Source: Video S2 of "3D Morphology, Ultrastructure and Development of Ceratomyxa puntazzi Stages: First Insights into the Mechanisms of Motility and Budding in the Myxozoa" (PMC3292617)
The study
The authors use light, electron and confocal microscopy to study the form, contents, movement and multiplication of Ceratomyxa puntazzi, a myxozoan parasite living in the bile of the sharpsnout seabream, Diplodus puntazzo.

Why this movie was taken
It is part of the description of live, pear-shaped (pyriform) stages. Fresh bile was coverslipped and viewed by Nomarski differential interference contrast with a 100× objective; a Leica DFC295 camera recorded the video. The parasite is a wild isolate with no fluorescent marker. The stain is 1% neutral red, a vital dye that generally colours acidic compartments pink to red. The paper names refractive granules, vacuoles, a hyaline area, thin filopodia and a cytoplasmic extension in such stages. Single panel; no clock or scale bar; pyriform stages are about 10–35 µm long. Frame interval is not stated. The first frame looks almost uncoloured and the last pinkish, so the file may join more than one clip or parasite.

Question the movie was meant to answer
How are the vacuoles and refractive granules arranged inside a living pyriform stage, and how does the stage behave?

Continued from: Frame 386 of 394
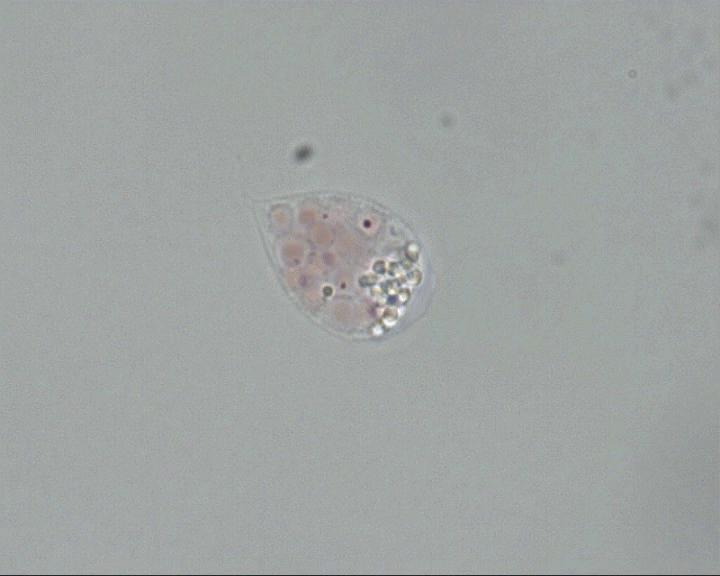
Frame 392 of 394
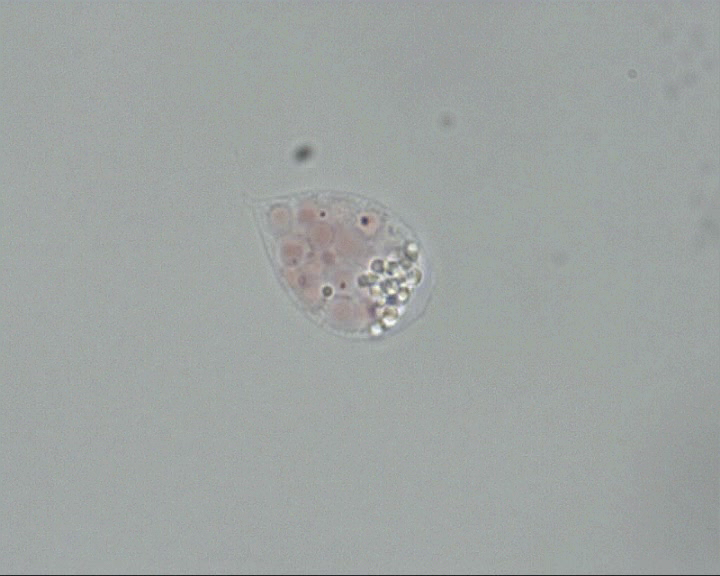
The parasite barely changes over these few frames: its blunt corner and wide, granule-free hyaline crescent both persist. The last bulge therefore has not relaxed yet, which fits slow cortical remodelling.

Inside, the most heavily stained body slips from near the middle of its pale pink profile to the edge nearest the tapered end, gradually and mostly in the second half, while the profile itself moves less. That difference fits a dye-rich inclusion mobile within a larger compartment, though a change in overlap could mimic it. A small dark body on the same flank shifts the same way, and the inner refractive granules move slightly, yet granules and vacuoles on the opposite flank hardly move. Weak local flow or a slight roll would explain this better than travel of the whole cell.

The small body also becomes darker and ringed as focus changes, so this is not evidence of new acidification. The vacuoles stay separate and no pinker, and the fine extension remains too faint to judge for growth.

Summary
The movie joins two pyriform *Ceratomyxa puntazzi* stages, with the cut between frames 2 and 3. Frames 1–2 match the end of Video S1, where the same undyed parasite works its filopodia. It crowds refractive granules into its blunt end, which bears filopodia, and its tapered end carries a thin cytoplasmic extension. The stained stage (from frame 3) keeps three zones throughout: neutral-red-loaded compartments along the body, unstained granules toward the blunt end, and a granule-free hyaline cap. The cap bulges and rounds repeatedly (frames 97, 125, 149, 199) and is angular again at frames 386–392, probably through cortical contraction. These deformations are small, up to about half a granule diameter, and granules never enter the cap.

The cell also turns about 27° in one direction: roughly 18° by frame 176, then a pause, then the rest from about frame 280. The turn accounts for much of the apparent movement of granules. The specks around the parasite sit in the same places in Videos S1 and S4, so they are dirt in the optics; the creep toward the tapered end, about a tenth of a body length after frame 200, could be stage drift. Dye loading does not rise.

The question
The movie answers the arrangement clearly and the behaviour partly. Frames 64, 199, 305 and 392 show stained, rounded compartments filling the body toward the tapered end, unstained refractive granules clustered near the blunt end with one or two set apart, and the hyaline cap beyond them. The undyed parasite has the same granule polarity, and Video S1 shows large compartments packing its body too. Neutral red supports acidic contents in the stained compartments, but DIC cannot separate vacuoles from dye-containing secondary cells. Whether the granules are lipid is unsettled: in Video S3, Nile red droplets mostly pack the tapered half.

The stained stage deforms its cap and turns slowly, with no visible filopodia or convincing travel, unlike the active stages of Video S1. There is no clock; only if the file plays in real time at 25 frames per second would the turn average just under 2° per second.

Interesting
First, the hyaline cap bulges, relaxes and widens while excluding granules (frames 97–199, 386–392). A contractile cortex could squeeze clear cytoplasm forward, as proposed for blebs of the myxozoan *Ceratonova shasta* (PMC6843538), while a meshwork holds granules back. I am confident of the deformation, but not of its cause, since slight rolling could add to it. Live actin labelling with latrunculin or blebbistatin would test it.

Second, the most heavily stained body shifts between the middle and edge of a pale stained profile (frames 285–392). It may be a dense inclusion moving inside an acidic vacuole, or lie within or over a secondary cell. I am moderately confident that it is enclosed. Other spots darken and fade in place as focus changes (frames 3, 285, 386), so darkness alone says nothing about acidity. Confocal z-stacks with membrane, nuclear and acidic-compartment dyes, backed by electron microscopy, would distinguish these.

Third, the cell turns in one direction, with a pause, without visible filopodia. *Sphaerospora molnari* rotates using membrane folds driven by actin (PMC5159882), but no such folds are seen here, and fluid drift is possible. I am sure of the turn, unsure of its origin. Comparing live with fixed or actin-inhibited parasites, with suspended beads tracking flow, would decide.

